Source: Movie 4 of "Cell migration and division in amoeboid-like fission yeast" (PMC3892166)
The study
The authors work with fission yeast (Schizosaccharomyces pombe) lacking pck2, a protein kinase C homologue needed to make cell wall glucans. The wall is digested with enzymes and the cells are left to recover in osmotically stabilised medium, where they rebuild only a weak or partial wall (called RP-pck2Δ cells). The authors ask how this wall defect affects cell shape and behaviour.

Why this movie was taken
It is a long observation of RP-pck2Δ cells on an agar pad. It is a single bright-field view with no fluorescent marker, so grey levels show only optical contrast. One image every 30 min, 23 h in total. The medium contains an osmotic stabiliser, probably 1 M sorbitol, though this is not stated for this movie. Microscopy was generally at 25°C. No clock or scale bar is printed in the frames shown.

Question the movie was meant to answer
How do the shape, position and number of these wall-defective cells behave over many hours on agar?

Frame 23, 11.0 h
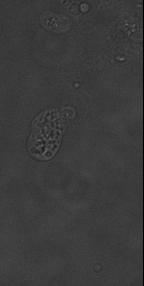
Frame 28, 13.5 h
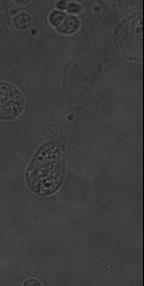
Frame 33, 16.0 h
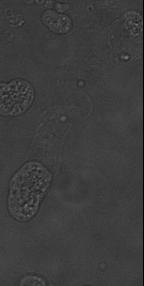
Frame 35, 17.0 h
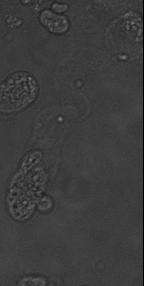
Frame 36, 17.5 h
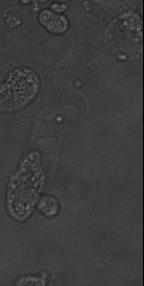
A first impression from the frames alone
The cell leaves a trail of persistent empty casings and relocates by vacating them. Seen: as the body advances by 10.0-10.5, 12.5 and 16.0 h, faint granule-poor outlines remain at sites it had occupied. The arc around the small knob at 10.5 h fits the earlier round body and is still visible hours later, followed by elongated outlines between it and the cell. Known: a walled protoplast under turgor can escape through a wall defect. Inference: net displacement of several cell lengths comes from repeated moulting, with each new surface stiffening and being abandoned, and needs no adhesion-based crawling. For a walled, normally non-motile yeast this is an unusual way to move.

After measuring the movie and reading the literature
Wall-weakened yeast moves by leaving empty wall shells
A fission yeast cell with a faulty wall pushes forward and leaves faint, emptied outlines behind it for hours, probably old cell wall; the authors already reported and arrowed this very trail.

Two things need saying first. No stain was used on the trail, so what it is made of is untested. And the finding's own test, that outlines coincide with earlier cell contours after drift correction, did not come out in its favour: 1 of 4 loosely segmented contours beat displaced copies, and 0 of 8 fitted ones did. The fits are imperfect and the outlines faint, so this is weak evidence either way.

What is seen is simpler. Fission yeast normally lives in a stiff wall and does not move. Here one cell with a weak wall advances across agar, and faint granule-poor outlines remain behind it from 10.5 to 23 h. The arc moves with a bead in the specimen at frames 22-24 and 32-43, while background smudges stay still over frames 6-25, so it is not a camera trace. At frames 26-30, when focus changes, the match is poor and does not follow the bead. Texture at the vacated site falls from 5.3-5.8 to 1.4-1.6, near background 1.1, but later reads 1.9-2.9. By eye the arc lies along the round body of 8.5-9.5 h. From 9.5 to 16 h the body moves 1.4-1.7 of its own lengths, less than 'several'.

Of three other transmitted-light movies of these cells, two show a vacated outline: Movie 2, where the rear boundary withdraws inside a standing shell, and Movie 5, in liquid. Movie 1 does not. A wild-type protoplast leaves a similar shell.

The best reading is old, incomplete wall left behind as turgor pushes the cell out and the rear detaches. That each step is one full moult is inferred. That no adhesion is needed is unsupported: the liquid movie used lectin-coated glass, and blocking actin or secretion abolishes protrusions.

The source paper, PMC3892166, already reports this. Its Fig. 2A is this movie, with arrowheads on this trail at 19.5 h. The text names 'presumably cell wall fragments' and proposes repeated turgor-driven protrusion with wall rupture and repair; Fig. 1E shows the rear retracting, and the Discussion adds partial wall on each new protrusion. Figs 3-6 and S1-S4 add no trail, except that S3A shows the wild-type shell. Only the idea of near-intact casings goes further, and my measurements do not support it. Real, already reported, low interest.

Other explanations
1) Agar imprints or tracks, about 6%. For: main movie is on agar; contours are not shown to match. Against: similar outlines in liquid on glass in 1 cell and a clear shell in 1 cell. 2) Membrane ghosts, shed cytoplasm or slime, about 8%. For: no marker in any trail; site texture stays above background at 1.9-2.9 vs 1.1; debris in the large parent at top right. Against: inner boundary separates from an outer shell in Movie 2. 3) Optical or camera trace, about 1%. For: low contrast and lost tracking at frames 26-30. Against: arc moves with the bead in frames 22-24 and 32-43 while smudges stay fixed over frames 6-25.

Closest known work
PMC3892166 (opened; the source): same cell, same trail, same explanation. Left as new: only the wording 'near-intact casings that keep earlier shapes', which my contour test does not support. No other paper was opened. PMC9337749 and PMC3212573, seen as title and opening only, treat blebs and amoeboid movement without a shed wall.

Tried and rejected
Contour coincidence: 1 of 4, then 0 of 8 with ellipse fits; my earlier statement that one site matched statistically is withdrawn. Regional texture in Movies 2 and 5 was a poor casing detector: in Movie 5 the SD in the box after vacating (5.5-6.2) is no different from before (6.0-6.2), because neighbours fall in it; in Movie 2 it falls to 7-8 only at frames 16-17. These are not used as support. Membrane marker movie: no casing to test. Literature searches gave nothing closer.

